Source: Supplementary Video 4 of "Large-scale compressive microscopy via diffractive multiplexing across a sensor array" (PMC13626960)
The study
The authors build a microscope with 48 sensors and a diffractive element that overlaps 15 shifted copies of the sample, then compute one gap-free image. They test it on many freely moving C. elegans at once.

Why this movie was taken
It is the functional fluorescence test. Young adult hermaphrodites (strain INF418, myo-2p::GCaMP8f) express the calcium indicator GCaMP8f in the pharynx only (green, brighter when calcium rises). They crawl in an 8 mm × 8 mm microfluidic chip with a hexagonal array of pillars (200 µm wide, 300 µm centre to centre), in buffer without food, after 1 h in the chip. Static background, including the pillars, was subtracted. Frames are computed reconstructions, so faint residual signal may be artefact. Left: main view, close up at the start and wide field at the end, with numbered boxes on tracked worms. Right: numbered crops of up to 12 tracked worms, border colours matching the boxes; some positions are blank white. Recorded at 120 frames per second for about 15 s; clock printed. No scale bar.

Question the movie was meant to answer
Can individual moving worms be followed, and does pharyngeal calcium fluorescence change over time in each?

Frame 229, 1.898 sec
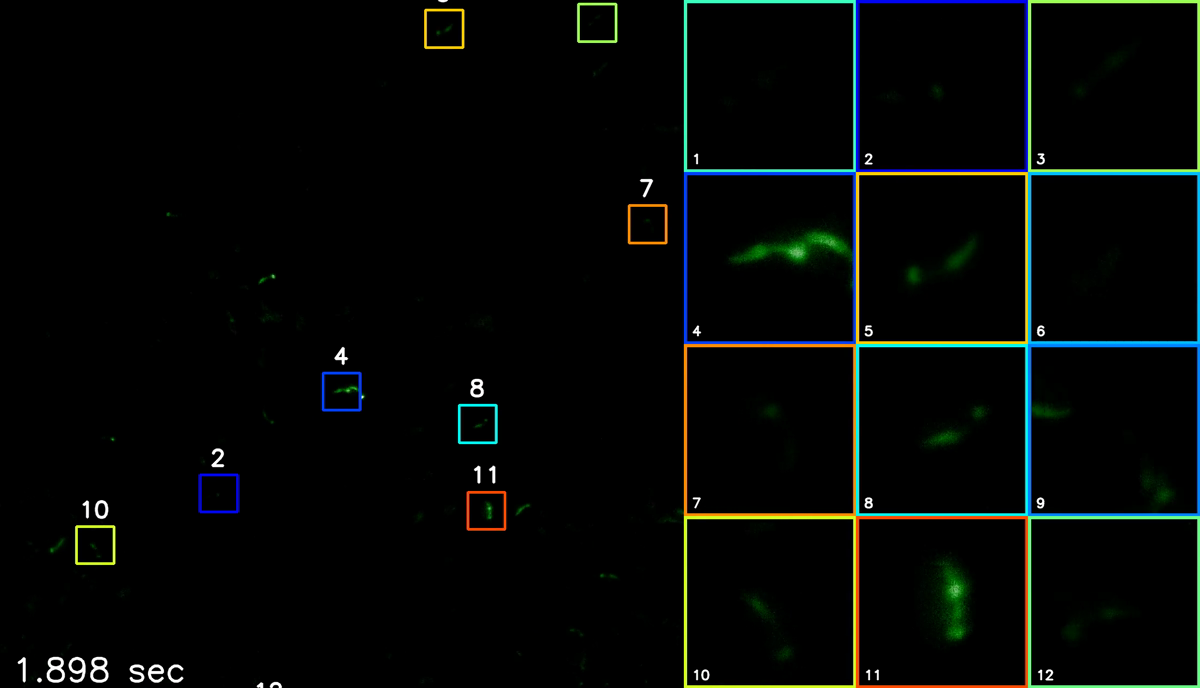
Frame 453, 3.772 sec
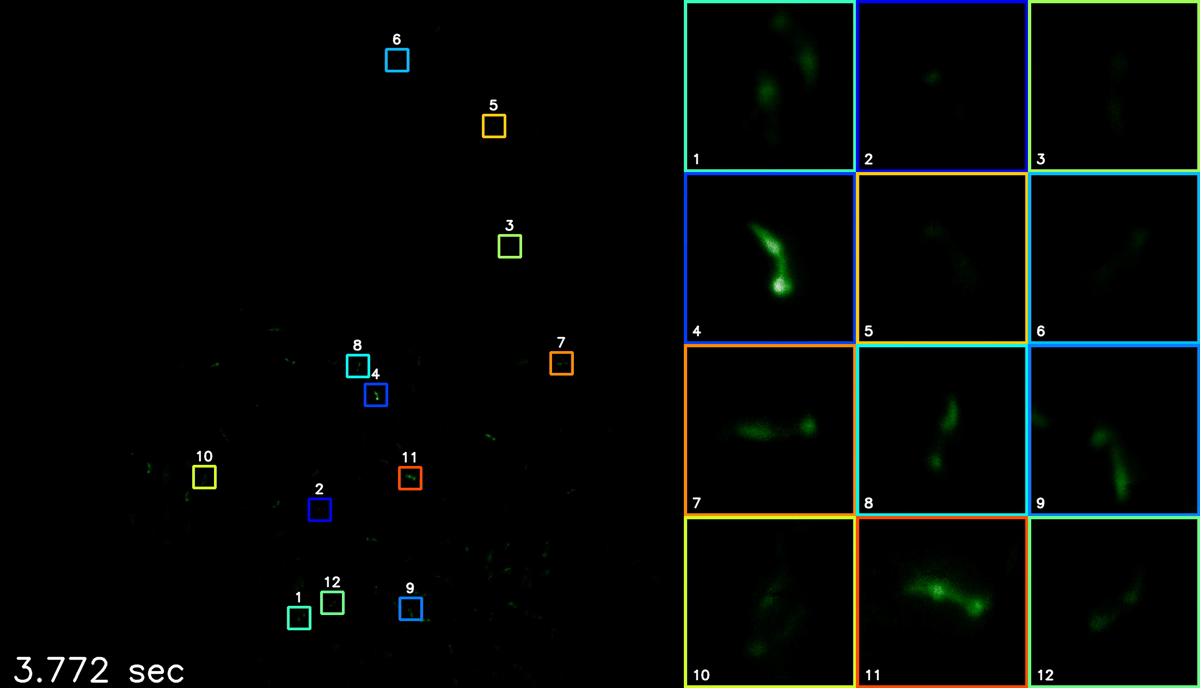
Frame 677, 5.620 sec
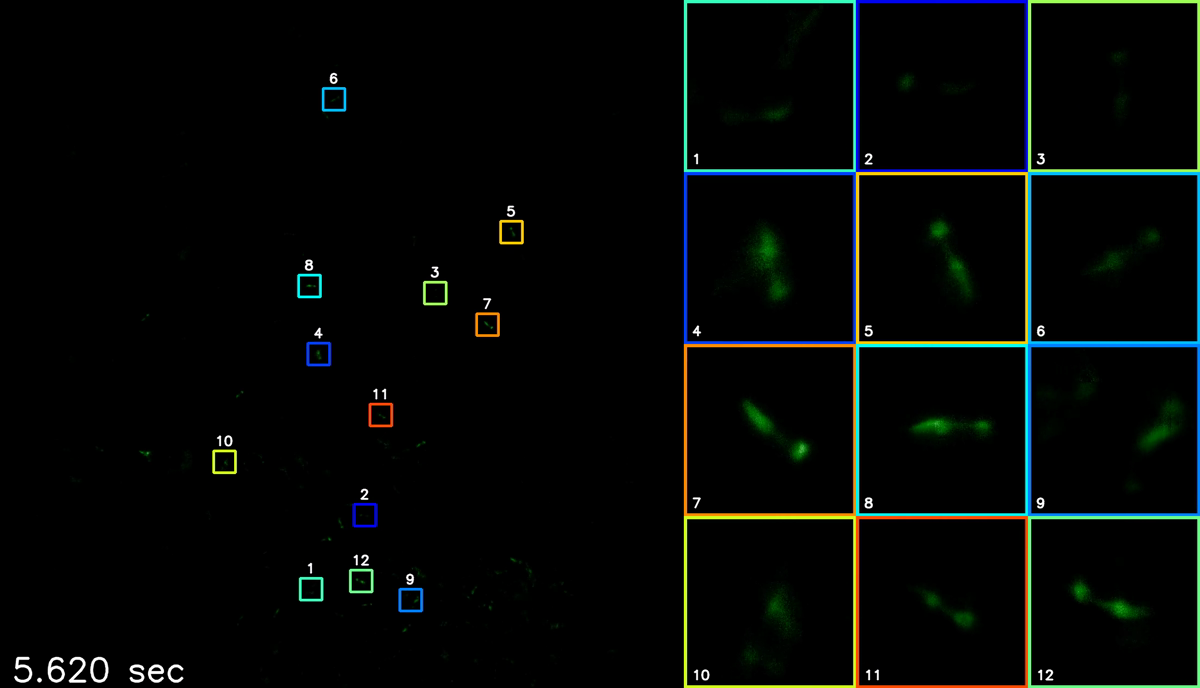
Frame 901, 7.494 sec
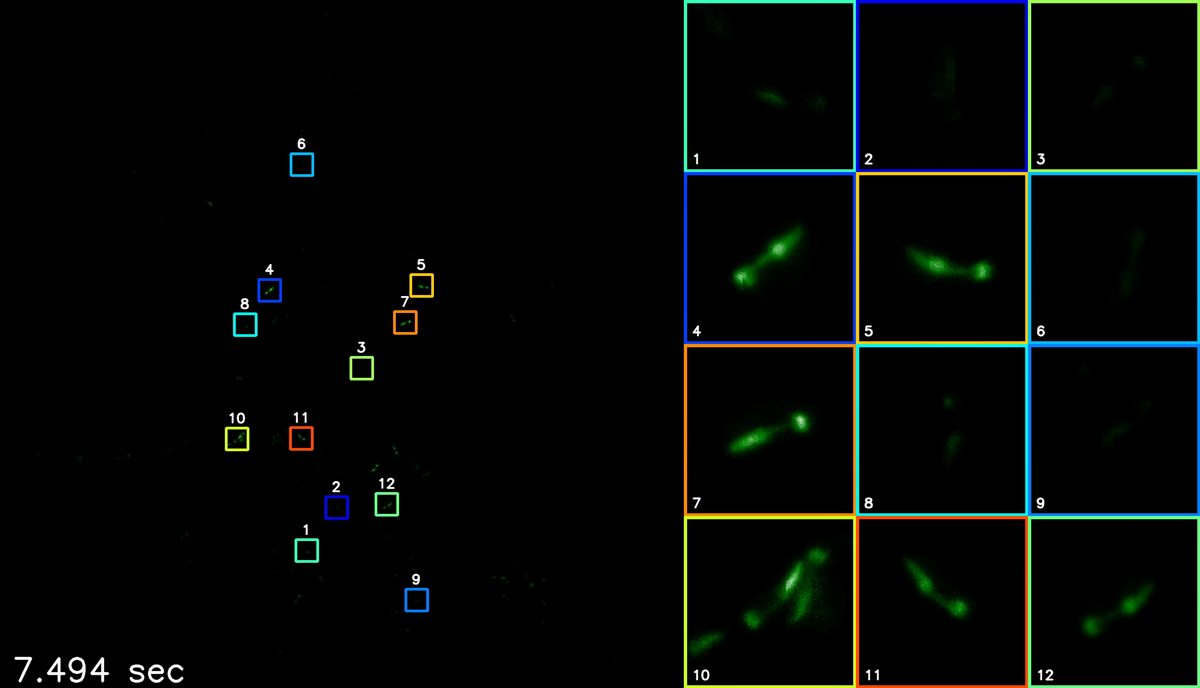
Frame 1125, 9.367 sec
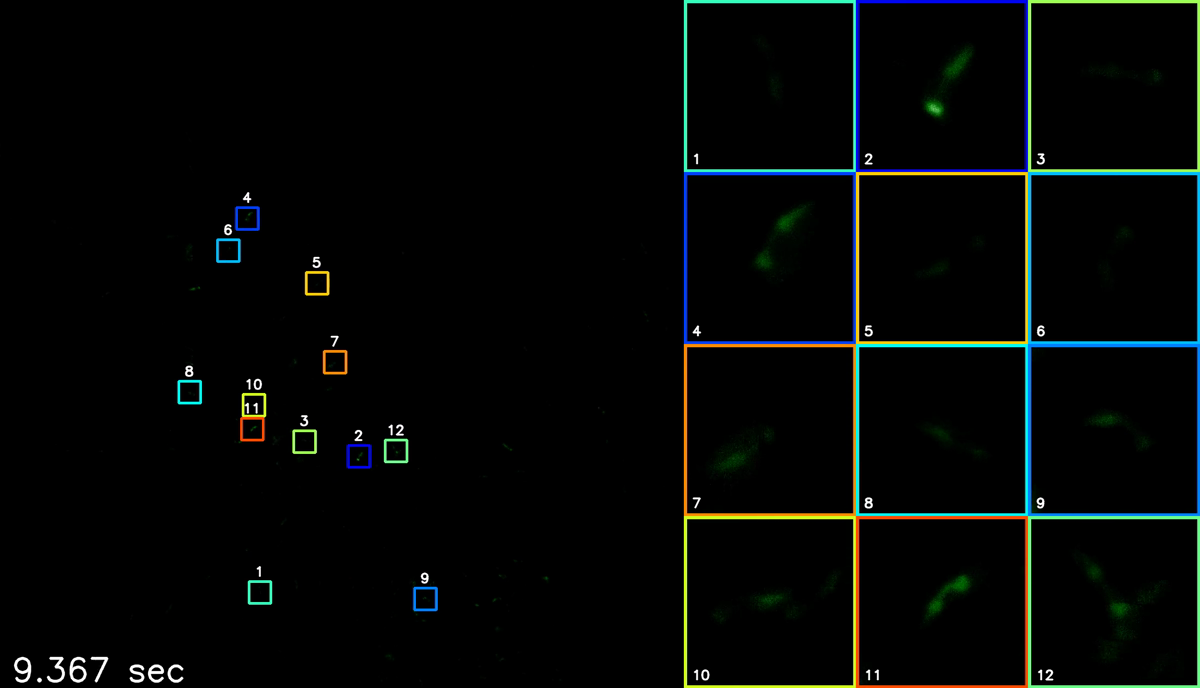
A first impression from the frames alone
Paired pumps recur every 0.5-0.7 s, which could match the swimming-like head-bend cycle. Pairs begin near 4.35, 4.95 and 5.5 s in worm 5 and near 5.75, 6.4 and 6.9 s in worm 11, with the two flashes about 0.2-0.3 s apart, while heads swing strongly. Established: worms bending in liquid cycle at roughly two per second, so the pair-to-pair interval is near one bend cycle. Inference: either pumping is phase-coupled to bending (mechanical or neural), or the pharynx passes through best focus twice per cycle and shapes apparent pairs. The argument that peaks occur at different head angles does not exclude the second reading, because two passes per cycle would also give different angles.

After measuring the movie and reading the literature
Paired pharynx flashes show no fixed head-bend timing
In foodless worms crawling among pillars, the throat muscle often flashes with calcium twice in quick succession, and although the gap between pairs is similar to one head swing in some worms, the flashes drift through the swing and can stop while the head keeps swinging; loose timing in a few worms is not ruled out.

The tests that would settle this (immobilized worms, a calcium-independent reference, head angle relative to the body) cannot be run on this movie. Fig. 4, where the authors plot the traces, could not be opened. What follows rests on twelve worms in one recording.

The worms are foodless young adults crawling between pillars, with a calcium reporter in the pharynx. The first reader saw flashes in pairs recurring every 0.5-0.7 s and wondered whether head bending sets that rhythm, biologically or by carrying the pharynx through focus.

The pairs are real: 9 of 9 named pairs in worms 5, 8 and 11, about 0.2 s apart. Over all worms 59 of 142 bursts are pairs and 72 are single flashes; pairs outnumber singles in 5 of 12 worms. A third quick flash is rarer than in shuffled intervals (19 versus 36 cases), clearly in worm 5, marginally in worm 8, not in worm 11. Raw data from the same recording match in 4 of 6 windows.

A tight bending link is not supported. Head bends take 0.60-1.12 s depending on the worm, a similar scale. But 238 flashes and 147 burst onsets show no shared phase at one or two per cycle (p from 0.59 to 0.94 in the main band, counting peaks, rises and onsets). Bends between bursts are not near whole numbers, and worms that bend faster do not burst more often. In the named windows the phase drifts, and worm 11 runs at about 0.6 bends per pair. In eight stretches from five worms the head swings 52-138 degrees without flashes.

Several results point the other way. Signal and angle are coherent in 3 of 11 worms, including worm 5, and onset clustering is nominally significant in 4 of 12. Of 36 population tests, 2 fall below 0.05, neither stable across filter bands. Simulated locking with 100 ms jitter scores close to what was observed. Loose or intermittent coupling in a few worms stays open.

Focus is a poor explanation. Swinging without flashes changes the signal far less than flashes do, and the chip is 70 micrometres deep while depth of field is roughly 100 micrometres or more.

The paper calls the flashes pumping; passages read do not discuss pairs or bending. Burst pumping at about 174 ms intervals with pauses at low food is known (PMC5296638). What is left is a modest description: multi-flash bursts here usually stop at two. That each flash is one pump, and why bursts stop, is inferred or untested.

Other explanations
1. Loose or intermittent coupling of bursts to bending (neural or mechanical), in some worms: about 18%. FOR: coherence in 3 of 11 worms; onset clustering in 4 of 12; worm 8's 4.18 and 4.90 s onsets share one phase. AGAINST: no shared phase, drifting phase, non-integer cycles, bending without flashes; the significant single-worm results are uncorrected.
2. Tight 1:1 or 2:1 coupling: about 1%. Excluded by the pooled tests and positive control.
3. Focus passes twice per cycle shape apparent pairs: about 3%. AGAINST: in 8 flash-free stretches of strong swinging the detrended log signal varies only 0.10-0.36; the 70 um chip is shallower than the fluorescence depth of field, roughly 0.1 mm or more by eye from Fig. S11f; pharynx width does not grow as signal falls (correlation -0.01 to +0.53), although thresholding may bias dim frames. The decisive red-reference test cannot be run here. A focus contribution to brightness short of creating pairs is not excluded.
4. Reconstruction artefact or neighbour overlap: about 3% for the named worms. FOR: each frame is reconstructed separately with L1/TV; some boxes (e.g. 4, 8, 10) at times hold another worm; raw match fails in 2 of 6 windows. AGAINST: raw match in 4 of 6 windows; the whole pharynx brightens while keeping its shape.
5. Shared illumination flicker: <1% (cross-worm correlation about 0).

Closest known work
Nearest: PMC5296638 (opened, passages): confined worms pump in bursts of fast regular pumping (interval peak about 174 ms) with slower irregular pumping and pauses at low food. Same: short within-burst interval, pauses. Differs: confined worms, grinder motion, no head angle; no doublets in the passages read.
PMC9462848 (PharaGlow, opened): crawling worms off food, irregular pumping about 2-2.5 Hz, rate versus speed. Same: pumping and locomotion together off food. Differs: not phase within a bend.
PMC11457936 (opened, passages): myo-2p GCaMP8f in pharynx. Same indicator; on food or serotonin, no bend analysis.
PMC7347390 (opened, passages): egg-laying and PDE activity are phase-locked to bends. Closest to the coupling idea; a different motor program.
PMC3969370 (opened, passages): head bends about 1.6 Hz swimming, 0.5 Hz crawling; pumping on land, not in water. These worms bend at 0.9-1.7 per second yet flash.
PMC5760098 (opened, passages): silencing body-wall muscle inhibits pumping; about tone and posture, not bend phase.
Left as new: only the doublet statistics and the phase test in these 12 worms.

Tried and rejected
Fixed 20-pixel blocks in raw Video 3 did not match the traces (best r 0.62, 0 blocks above 0.75, below null), since the copies move. Path-following over the full window gave one hit at r>0.85 (worm 8, 0.87; best 0.79 and 0.72 for worms 5 and 11). Shorter windows with the upright map gave hits in 11 of 18 runs against 4 of 54 for mirrored maps, but usually only one patch each. Time-shifted traces often gave more hits than the true one (0 to 93 patches), because single-peak windows correlate widely, so that null neither supports nor excludes the match; the raw evidence rests on the mirror control. Worm 9 coherence was invalid (NaN). Coherence and single-worm phase p-values are uncorrected; flash-free stretches were chosen by eye. Crops are display-scaled 8-bit with some saturation.

